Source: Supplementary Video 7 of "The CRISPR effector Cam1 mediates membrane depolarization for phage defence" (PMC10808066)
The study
The authors put Cam1, a protein with a transmembrane helix and a CARF domain from Nitrosococcus halophilus, into a type III-A CRISPR system carried on a plasmid in Staphylococcus aureus RN4220, and test what it does when the system recognises a target transcript, including during phage infection.

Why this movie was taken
It is one of a set following individual cells after phage exposure. These cells carry NhCam1, a Cas10 whose DNA-cutting (HD) domain is inactivated (dCas10), and spacer spc14, which targets a transcript made early in the phage cycle. The phage, ΦNM1γ6-GFP, expresses GFP early in infection, so green marks infected cells; grey is phase contrast. It was given at about 10^6 PFU per µl, a lower concentration than in most companion movies (about 10^7). Cells are in a CellASIC microfluidic plate. Per the methods: BHI medium for 1 h, phage for 15 min, then BHI to the end. One image every 2 min for 17 h; printed clock 0 to 1020 min; a label names the medium flowing. Single panel; no scale bar seen in the frames supplied.

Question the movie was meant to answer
What happens to individual cells, green and non-green, during and after exposure to this lower phage concentration?

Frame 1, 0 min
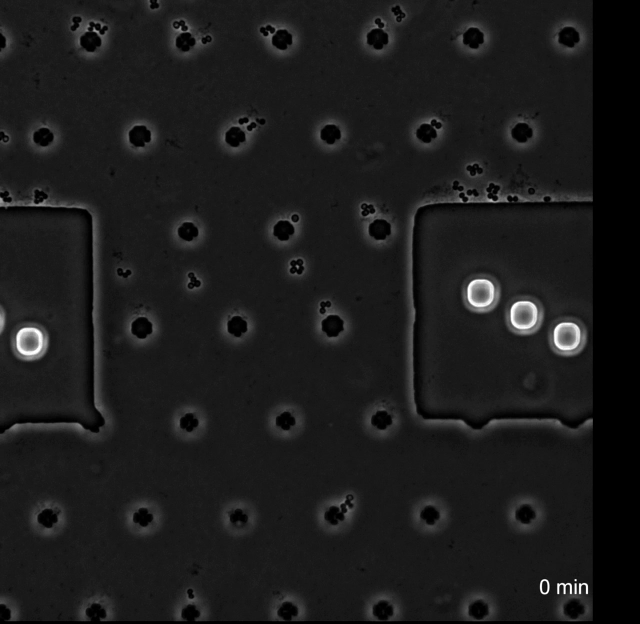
Each small clump of dark spheres is a founding group of *Staphylococcus aureus*, a coccus that divides in successive planes and keeps its daughters attached, hence the pairs, tetrads and short irregular clusters scattered across the chamber and lodged against its support pillars and walls.

Every cell should carry the type III-A complex, whose spc14 guide matches an early phage transcript. In type III systems generally, target RNA binding stimulates the Palm domain of Cas10 to make cyclic oligoadenylates, which CARF proteins sense. Here dCas10 cannot cut DNA, although the Csm complex can normally still cleave the target transcript, so NhCam1 is the main effector under test. Its transmembrane helix suggests that it acts on the membrane, probably slowing or stopping the host before phage can multiply.

GFP will report that a phage has injected its genome and begun early expression; it will not itself show that Cam1 is active. At this lower dose, some cells may escape the first encounter, so infected and uninfected neighbours can be compared for growth, arrest or lysis.

For now the population is sparse and phage-free: no cell shows GFP, and most are compact and phase-dark, consistent with intact cells. Whether they are growing cannot be judged from one frame.

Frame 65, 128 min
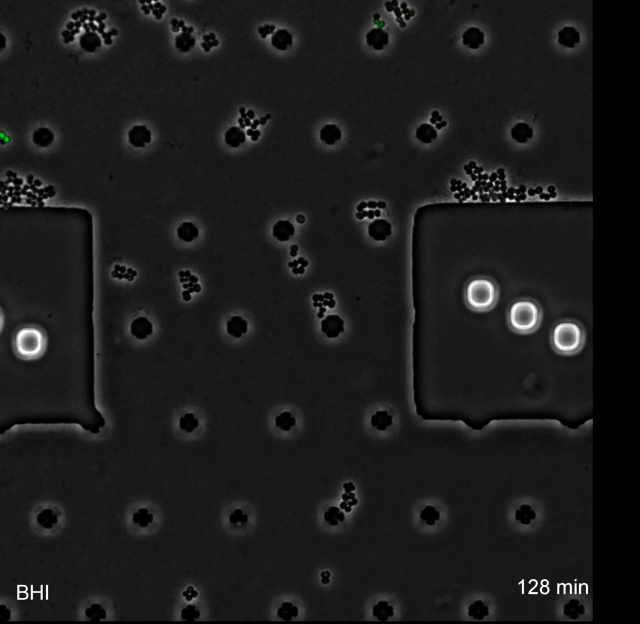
Most cells are growing and dividing through the phage pulse, while a few cells in two small groups have become infected. Between 0 and 128 min, the clusters along the two wall ledges grow roughly two- to threefold and several pairs and tetrads become packed clumps, so the host is healthy and dormant NhCam1 is not blocking growth.

Phage flows from 60 to about 74 min and BHI is back by 76 min. GFP appears faintly near 100 min in two cells of a group at the chamber edge, and near 112 min in two cells beside an upper pillar, then brightens steadily. Each group still holds an attached neighbour without GFP. The delay of about 40 min or more from the start of the pulse probably combines adsorption, injection, early transcription and GFP maturation. That so few cells are positive fits the low dose, although weak or late infections could be missed.

The spc14 target should now be transcribed in these cells, probably activating Cam1. They remain intact so far, but both groups started small, so arrest is not yet established. One lone GFP-negative cell has not divided since the start and is turning paler, so not every stalled cell reflects infection.

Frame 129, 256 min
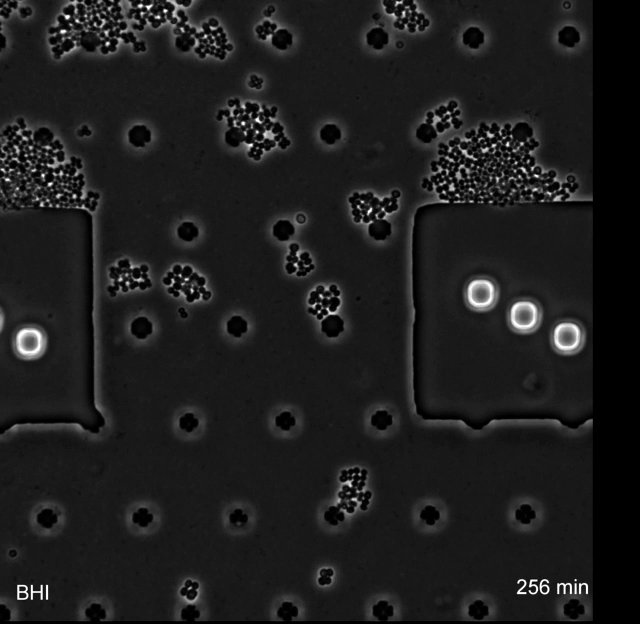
The infected cells lyse one after another and the infection passes to attached neighbours, while the staphylococci around them keep multiplying. At the chamber edge, the first two GFP-positive cells lose all their signal within single 2-min steps, by 134 and 136 min, leaving dim, shrunken remnants. The two beside the upper pillar do the same by 140 and 156 min, leaving pale ghosts. Such sudden loss of cytoplasmic GFP with a remnant left in place points to phage lysis rather than dimming or detachment.

The neighbours that had stayed GFP-negative then become infected: the edge one brightens from about 164 min and the pillar one from about 180 min, some 25 to 40 min after the lyses beside them. That interval fits released phage starting a second round, although late expression from the original pulse is possible. The pillar cell visibly enlarges while GFP-positive, so it is not frozen. Both lose their GFP abruptly, by 220 and 224 min. Cam1 therefore did not visibly save these cells or stop their lysis, perhaps because it acted too late or too weakly in them.

No third round is visible by 256 min, even though a cluster lies only a few cell widths from the pillar group. Flow may carry virions away, or Cam1 may have reduced their number. The right-hand ledge colony spreads around a nearby pillar, a pair that settles by 170 min is a tetrad by 214 min, and the left ledge colony overruns the edge remnants near 244 min. Growth is uneven even without GFP, and the lone undivided cell is now a pale-centred ring, probably damaged or dead.

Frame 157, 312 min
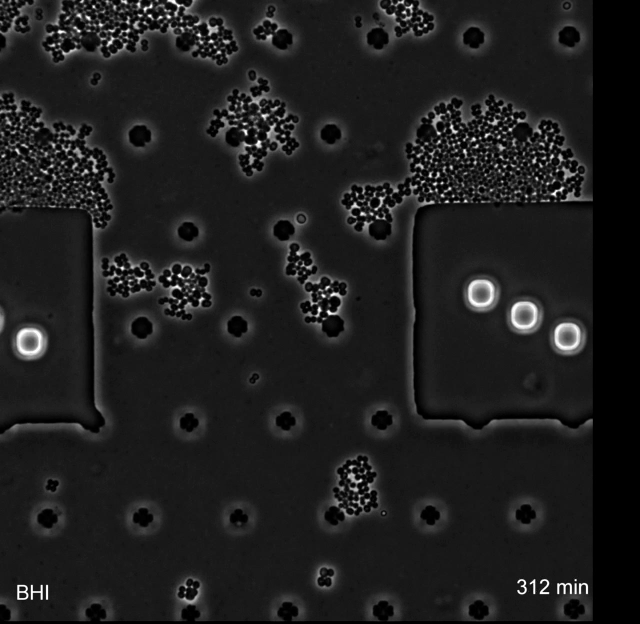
GFP-negative survivors are now taking over the chamber, and no further wave of infection is visible. The right-hand ledge colony widens steadily, absorbs the cluster at the neighbouring pillar by about 274 min and touches the corner cluster by 312 min, while the left colony spills past its ledge. This looks like division pushing cells outward, with growth limited by space and loss to flow rather than by immunity.

New pairs and a tetrad appear in open areas from about 284 min, too suddenly to be local growth; they are probably cells shed from colonies and carried here by flow.

No GFP is evident, some 90 min after the last infected cells lysed, and their faint remnants beside the upper pillar do not regrow. The cluster next to them keeps adding cells. The phage released there has therefore started no visible third round, whether because flow removed it, because few virions were made, or because infected cells now hold GFP below detection. Several small groups, including one beside an upper pillar and a lower tetrad, gain few cells, and the pale ring stays undivided; without GFP, their slowness cannot be assigned to Cam1.

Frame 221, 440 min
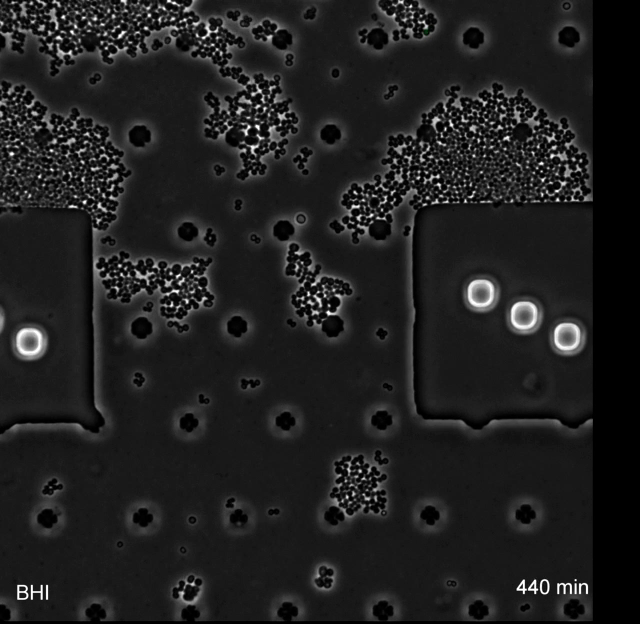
Growth of the GFP-negative population slows sharply across the whole chamber at about 320 to 360 min, although it does not stop. The ledge colonies, the lower pillar cluster and the two clusters beside the left block, which merge by 334 min, all flatten at nearly the same time. From 128 to 256 min the lower pillar cluster had grown roughly threefold; from 312 to 440 min it gains only modestly.

Isolated groups slow too: the lower-left tetrad adds only a few cells and a pair near the top barely divides. This weakens my earlier view that space and flow loss were the main limits. Nutrient depletion by the crowded chamber, or reduced medium exchange, is a likelier cause, because it would reach crowded and isolated cells together.

One cell at the edge of the upper-right cluster, the cluster beside the pillar where infected cells had lysed, gains a weak GFP signal from about 325 to 335 min and keeps it to 440 min without dividing or lysing. This may be a late or partly blocked infection, possibly from phage released nearby, but the signal is only about a quarter as bright as in the earlier infected cells, so autofluorescence of a damaged cell is not excluded. A single weakly positive cell cannot explain the general slowing.

Single cells, pairs and small groups now dot the open areas, probably shed from colonies and settling rather than dividing there, and the pale ring remains inert.

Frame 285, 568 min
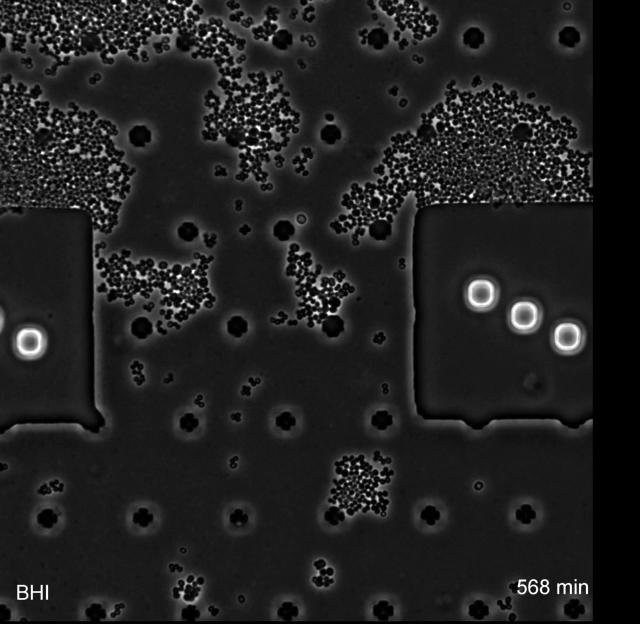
The GFP-negative population is now close to a standstill, probably entering a stationary-like state. Over 128 min the ledge colonies advance only slightly, mainly toward the right-hand chamber edge, and the lower pillar cluster gains few cells. An attached pair below the upper-middle cluster stays a pair throughout, although it has open space around it. Crowding alone therefore cannot explain the slowdown, which fits falling nutrients or poor medium exchange better. A few small groups still enlarge, including one below the left-hand cluster, so arrest is not complete.

New pairs and tetrads keep appearing in open areas, and a short chain appears beside the central cluster by 482 min. Such sudden arrivals suggest shed cells settling, so not every gain reflects division.

The weakly GFP-positive cell at the edge of the upper-right cluster stays intact and undivided while its signal declines slowly through the interval. It neither brightens nor lyses as the earlier infected cells did, and no neighbour turns positive. That would suit a cell held in a blocked infection, perhaps by Cam1, but its uninfected neighbours are also barely dividing, so arrest cannot be credited to Cam1. The other cells stay phase-dark without visible mass lysis, and the pale ring remains inert.

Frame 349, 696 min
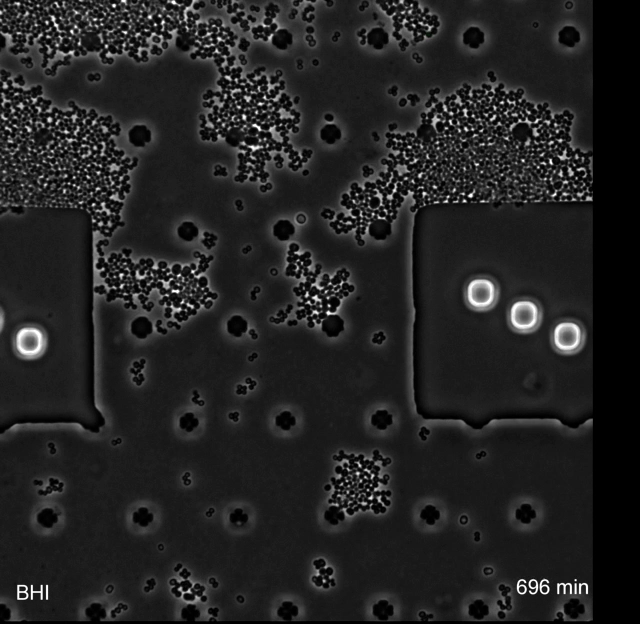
The GFP-negative staphylococci have almost stopped adding cells, and changes at the colony margins now look more like loosening and exchange than growth. Over 128 min, the lower pillar cluster and the two-part cluster beside the left block keep nearly the same extent. The isolated pair below the upper-middle cluster is still a pair, and the group below the left-hand cluster, which was enlarging before, has levelled off. Slow gains may continue: a small group near that pair spreads and links to the upper-middle cluster, though rearrangement could contribute.

The right-hand colony's flank opens gaps and small groups appear just outside it. Cell-wall hydrolases that separate daughters, helped by flow, may be releasing cells. Open-area cells also turn over: a tetrad shifts by 590 min and then disappears from its site, and a pair beside the right block leaves by 674 min.

The one weakly GFP-positive cell at the edge of the upper-right cluster remains dim, intact and undivided, and no other cell becomes positive. The chamber-wide stall therefore still looks like nutrient limitation rather than Cam1 arrest. A few loose cells are pale-centred, perhaps damaged or slightly out of focus, but there is no mass lysis.

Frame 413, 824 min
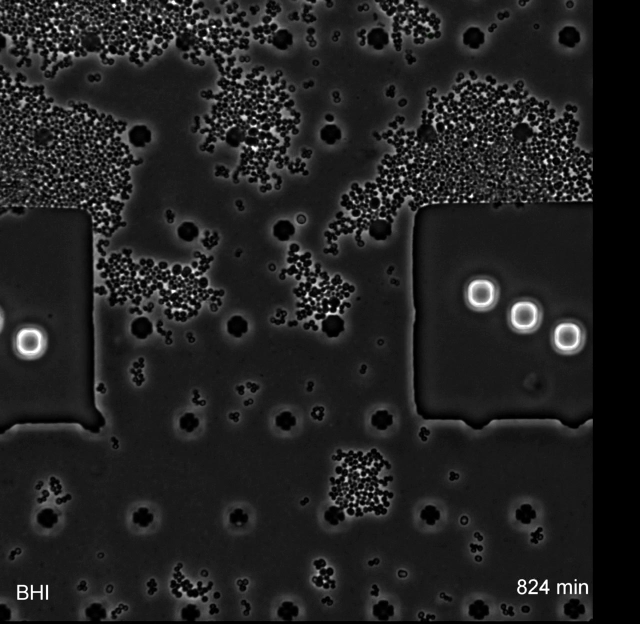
The GFP-negative population is now close to balance: cells are shed, moved and resettled, but few are added. The lower pillar cluster, the two-part cluster beside the left block and both ledge colonies keep almost the same extent over 128 min. The attached pair below the upper-middle cluster is still a pair, so the stall persists even where there is open space.

The clearest changes are around the arm of the right-hand colony. A small loose group resting just off its flank drifts toward the tip and is gone soon after 718 min, while the arm itself stays in place. Other small groups then gather by its lower tip and join it by 824 min. This suggests flow moving weakly held cells along the colony margin, perhaps after wall hydrolases have parted them, rather than lysis or loss of the colony. Elsewhere a tetrad beside the right block disappears and a ring-like foursome arrives near the lower pillars.

The weakly GFP-positive cell at the edge of the upper-right cluster is now barely above detection, still intact and undivided; no other cell shows GFP. Stationary-like nutrient limitation remains likelier than Cam1 activity for the population as a whole. Most cells stay phase-dark and the pale ring is inert, but intact appearance does not prove viability.

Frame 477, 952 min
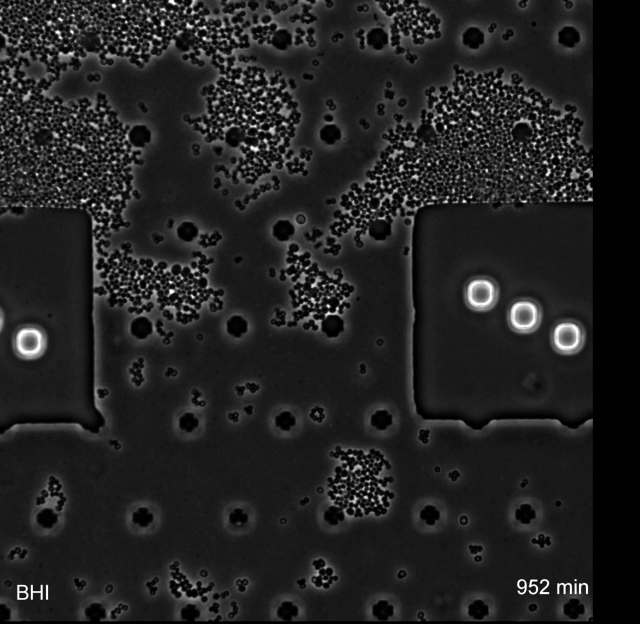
The GFP-negative population remains in a stationary-like balance, with cells mostly repacking and exchanging at colony edges. The lower pillar cluster and the two-part cluster beside the left block barely change in extent over 128 min. The main change is that the left ledge colony creeps gradually toward the colony above, and cells dangling from that colony help bridge the gap, first touching near 910 min and joined more firmly by 952 min. Residual division could drive this, but so could loosened packing or cells arriving from upstream; small gaps opening inside the right-hand colony support some loosening.

The small group beside the pillar above the two-part cluster turns and flattens between about 850 and 875 min but holds together, so its daughters are still attached while flow or contact reshapes the group. A short chain extends below the upper-middle cluster between 930 and 952 min, too fast for division. Cells at that cluster's trailing tip loosen just beforehand, so the chain was probably peeled from it, although arrivals could contribute.

The last trace of GFP, in the cell at the edge of the upper-right cluster, falls below detection near 840 min while the cell remains in place. That slow fade, with no burst or remnant, is unlike the abrupt losses of the early infected cells. The pale ring stays inert and there is no mass lysis. Late Cam1 activity therefore remains unsupported, although these frames cannot show whether the resting cells are viable.

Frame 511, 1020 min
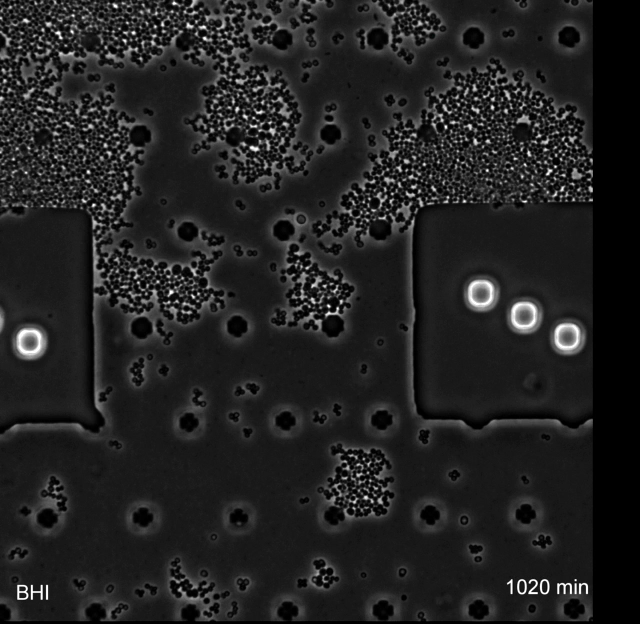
The GFP-negative population ends the movie in its stationary-like balance, with local exchange of cells but little net growth. The lower pillar cluster and the two-part cluster keep their extent over the last 68 min. The chain that had appeared below the upper-middle cluster is gone by 964 min, leaving scattered small groups, and the ring-like foursome near the lower pillars has also gone by the end. Both losses suggest weakly held cells moved by flow. At the right-hand colony's lower tip, loose groups form a tapering arm by 986 min, which has shortened and loosened again by 1020 min. Residual division may add a few cells, but rearrangement dominates.

No GFP is evident and there is no mass lysis. At this dose, then, six visible infected cells in two small groups lysed in two rounds, one more cell showed a weak, long-lived signal without lysing, and GFP-negative cells filled much of the chamber before stalling. The spread from first to second round argues against complete protection of each infected cell. The failure to spread further fits Cam1 limiting phage output at the level of the population, but sparse infection and virion washout could give the same outcome.

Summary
In this type III-A system, a spc14 guide that recognises an early phage transcript should trigger dCas10 to make cyclic oligoadenylates. The CARF protein Cam1 senses these; later work cites it as depolarising the membrane and blocking the phage lytic cycle (PMC12642688). GFP reports early phage expression, not Cam1 activity.

Sparse founding groups of staphylococci divided through the phage exposure (60 to about 74 min), so dormant Cam1 did not block growth. Two cells in a group at the chamber edge turned GFP-positive near 100 min and two beside an upper pillar near 112 min. All four lost GFP abruptly between 134 and 156 min, leaving remnants, which indicates lysis. An attached, previously negative neighbour in each group then brightened, from about 164 and 180 min, and lost GFP just as abruptly by 220 to 224 min. No third round was obvious, but one cell in a nearby cluster held a weak signal from about 330 to 840 min without lysing.

GFP-negative cells expanded severalfold by 256 min and merged into large colonies by 312 min. They slowed sharply at about 320 to 360 min and neared standstill by 568 min, probably through nutrient limitation. From about 696 to 1020 min, shedding, resettling and repacking outweighed growth, without visible mass lysis.

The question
Most GFP-negative cells grew through and after exposure and founded the final population, then stalled. The few brightly GFP-positive cells were not rescued: all six lysed, some 30 to 60 min after turning positive. Infection probably passed to attached neighbours, since these turned positive 25 to 40 min after the lyses beside them, but it did not sweep the chamber.

This fits partial protection, with Cam1 perhaps reducing phage output, but does not prove it: washout or few infections could also stop the spread. In the companion movie of the same strain at the higher dose, many infected cells also lose GFP suddenly, while others stay intact and fade over hours, so both fates occur. Deciding needs matched cells lacking Cam1 or spc14 at this dose, and more infected cells followed individually.

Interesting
First, the neighbours without GFP at 128 min were not escapees: both turned positive after the cells beside them lysed. I am confident of the order and less sure of transmission, because late expression from the first pulse is possible. Test it by blocking adsorption after the pulse or by marking incoming phage DNA.

Second, the weakly positive cell persisted for about 500 min, intact and undivided, and faded slowly. It may be a late infection held in check, or a damaged, autofluorescent cell. Confidence is low, with one example and uninfected neighbours that were also stalled. A membrane-potential or cyclic oligoadenylate reporter could tell.

Third, GFP-negative need not mean uninfected. With another CARF effector, Csm6, and nuclease-dead Cas10, early-target spacers gave arrested cells with little or no GFP (PMC10888962). Continued growth argues against this for most cells here, but a few slow groups could hide such infections. Meanwhile the later stall hit crowded colonies and an isolated pair alike, which suggests depleted medium; raising flow or renewing BHI late would test it.

